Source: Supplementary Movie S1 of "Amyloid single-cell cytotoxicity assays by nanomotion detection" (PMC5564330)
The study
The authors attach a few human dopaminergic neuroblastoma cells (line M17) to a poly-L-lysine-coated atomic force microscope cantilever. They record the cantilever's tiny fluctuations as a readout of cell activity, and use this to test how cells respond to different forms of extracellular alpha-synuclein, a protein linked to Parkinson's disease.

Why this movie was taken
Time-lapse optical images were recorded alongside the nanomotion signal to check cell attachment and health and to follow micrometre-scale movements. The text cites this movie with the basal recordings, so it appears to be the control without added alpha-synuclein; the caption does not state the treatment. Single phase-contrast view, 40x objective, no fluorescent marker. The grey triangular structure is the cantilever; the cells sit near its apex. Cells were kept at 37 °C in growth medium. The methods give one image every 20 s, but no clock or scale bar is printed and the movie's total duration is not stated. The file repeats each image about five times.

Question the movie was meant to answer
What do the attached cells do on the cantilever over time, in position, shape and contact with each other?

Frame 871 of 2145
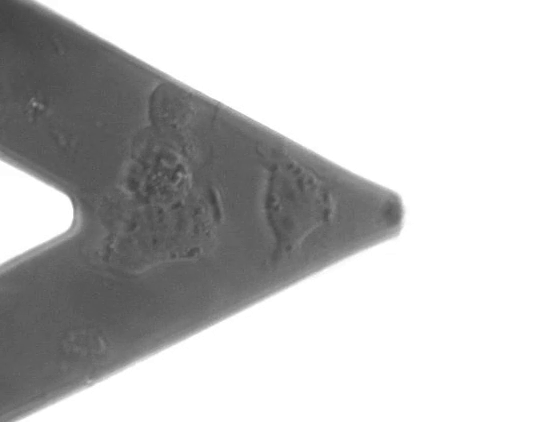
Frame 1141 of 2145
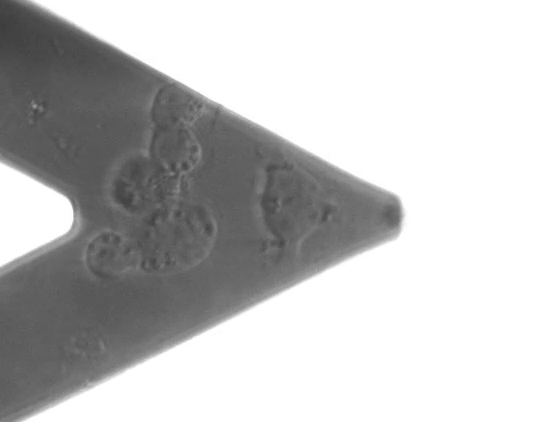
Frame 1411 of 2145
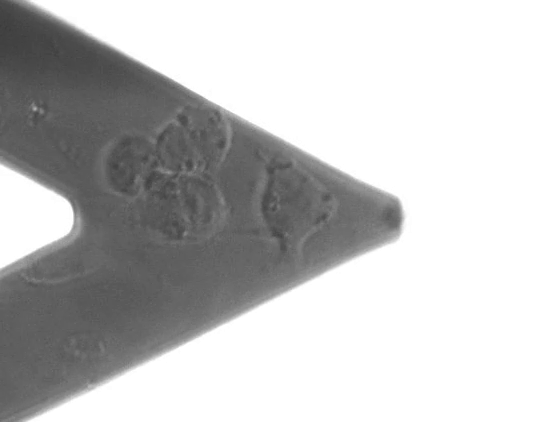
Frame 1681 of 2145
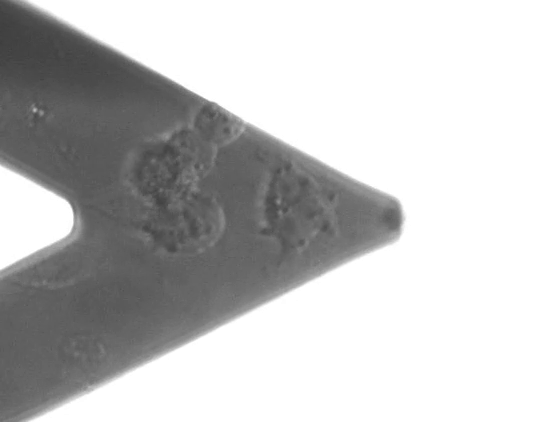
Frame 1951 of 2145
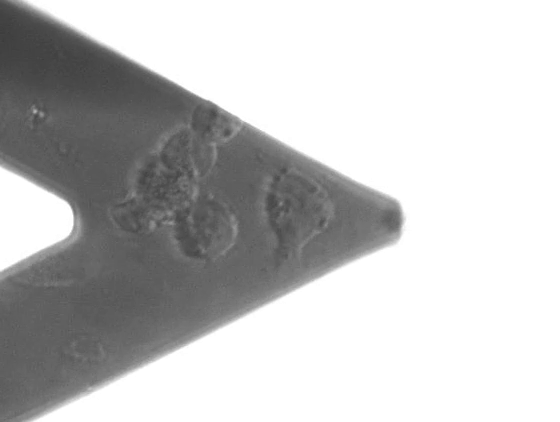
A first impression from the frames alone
A granule-bearing process reaches the tip cell, persists as a fine line for about half an hour, then its remnant returns as a granular knob. Seen: granules leave the tip-facing corner of the large cell, jostle in the gap and reach the tip cell's margin. A fine straight line then joins the two cells (clear at 1101-1529). It vanishes first on the large cell's side, a dark stub remains on the tip cell, and a granular knob lies in the gap at 1713 before merging into the large cell. Established: neurites and nanotube-like processes can carry granules, and stretched membrane threads recoil. Inference: the sender recovers its own process tip after a failed or temporary contact. The odd part is the order of events: the line seems to be lost near its origin, yet the remnant goes back to that origin. This needs either a thread too thin to see or re-capture of a shed fragment. A structure like this could be mistaken for cargo transfer in alpha-synuclein studies.

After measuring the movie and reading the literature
A cell's probing arm returns as a blob
In one event, a cultured nerve-like cell pushed grainy material along a thin arm to its neighbour, the visible link later faded, and a grainy blob left at the neighbour travelled back and merged with the outline of the cell that had sent the arm.

This is one event in one cell pair (1 of 3 movies). Two tests that would prove the first reader's mechanism are missing or negative: no dye shows which cell owns the returning blob, and no thread could be detected in the 40 frames before it left.

What is seen: two M17 neuroblastoma cells on a cantilever, a large one in the cluster and a flattened one at the tip, make a temporary connection. Granules leave the lower right corner of the large cell from about frame 921, move about in the gap, and reach the tip cell by 1085-1121. Behind them stretches a straight dark line, several times stronger than a control band. It slides about 28 px relative to the lever, so it is not a scratch.

Around 1569-1581 the line fades, first beside the large cell, though that end had weakened and recovered before. A dark stub on the tip cell thickens, rounds up and detaches near 1697, pointed toward the large cell. It starts along the old line at 2.5-5 px per four frames, speeds up to 11-12 px, and merges with the large cell's outline by 1721-1733.

The order of events is thus right, but the clock is doubtful. No periodic duplicate images appear after the opening segment. At the supplement's 20 s per frame the whole file lasts 11.9 h, in line with its "up to 12 hours". The link then lasted about 2.8 h, not half an hour.

Untested cause: I favour ordinary neurite behaviour (55%). A process touches a neighbour, its shaft thins out of sight, and its end is pulled home as a retraction bulb. Such bulbs merging with the soma are described in NG108-15 cells, and SH-SY5Y bridges can thin below brightfield visibility. Against it stand the missing thread, a landing point about 13 px below the old attachment, and the lack of a repeat. Recapture of a severed end (25%), a piece of the tip cell (15%) and debris (5%) stay open.

Movie S3 shows bridges that withdraw without a returning knob; S2, sampled coarsely, shows nothing comparable. The paper names neurite links and viable control cells, but not this sequence in the passages read.

The nearest paper, PMC5322400, follows particles that stay in the accepting cell. What remains new is a single apparent return. Two-colour membrane dyes, filmed past the loss of the visible link, would decide.

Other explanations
Severed end left on the tip cell, then shed and recaptured by the large cell: about 25%. For: the line fades first on the sender's side, no thread at 1661-1700, landing point off the old attachment. Against: directed travel from the moment of release with a pointed leading end.
Tip cell's own protrusion or bleb, pinched off and taken up by or sliding over the large cell: about 15%. For: at 1581-1681 the stub is broad-based on the tip cell. Against: the sender's granules had arrived at that place. Membrane ownership cannot be settled without labels.
Loose debris or drift: about 5%. Against: the knob is seen to form from the stub, lever drift is about 1 px per 160 frames, and the path is directed. Not tested against other free debris, because no comparable free particle was tracked.
Scratch or fibre fixed on the lever: excluded for the line, which moves about 28 px relative to the lever.
Open tunnelling nanotube or cargo delivery: untested; some granules may have entered the tip cell at 1101-1121.

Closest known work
Nearest: PMC5322400 (opened at passages). SH-SY5Y cells form thin bridges by protrusion or by moving apart; some thin until invisible in brightfield; bridges last hours; many give no visible transfer; where transfer occurs the particle stays in the ACCEPTING cell. Same: human neuroblastoma, hours-long bridge, loss of visibility. Differs: here the granular end goes back to the apparent sender.
PMC3705140 (opened at passages): NG108-15 growth cones collapse into a bulb that is pulled back and merges with the soma. Same: bulb, return, merging. Differs: the bulb is on a neurite, and no partner cell or invisible shaft appears in the passages read.
PMC8291706 and PMC5719970 (abstracts only): transfer through nanotubes, not return.
PMC9023195 (abstract only): migrasomes are released or taken up by surrounding cells.
PMC10585809 (abstract only): filopodial tip vesicles shed to other cells.
Left as new: only the combination, in one event, of hours of contact, loss of the visible link, and later return of the granular end from the partner cell.

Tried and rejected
Scratch or lever feature: rejected by registration. Free elastic recoil: too slow to fit. Free diffusion: path too straight at first (inferred scale). Exact fivefold image repetition: not supported. Hidden thread just before departure: searched for and not found at 1661-1700, though the same measurement found the line clearly earlier. Second returning knob in S3, frames 406-472 and 1081-1201: not found. S2: sampled frames only. Not possible here: membrane dyes, cytoskeletal labels, the lever signal at attachment and release.

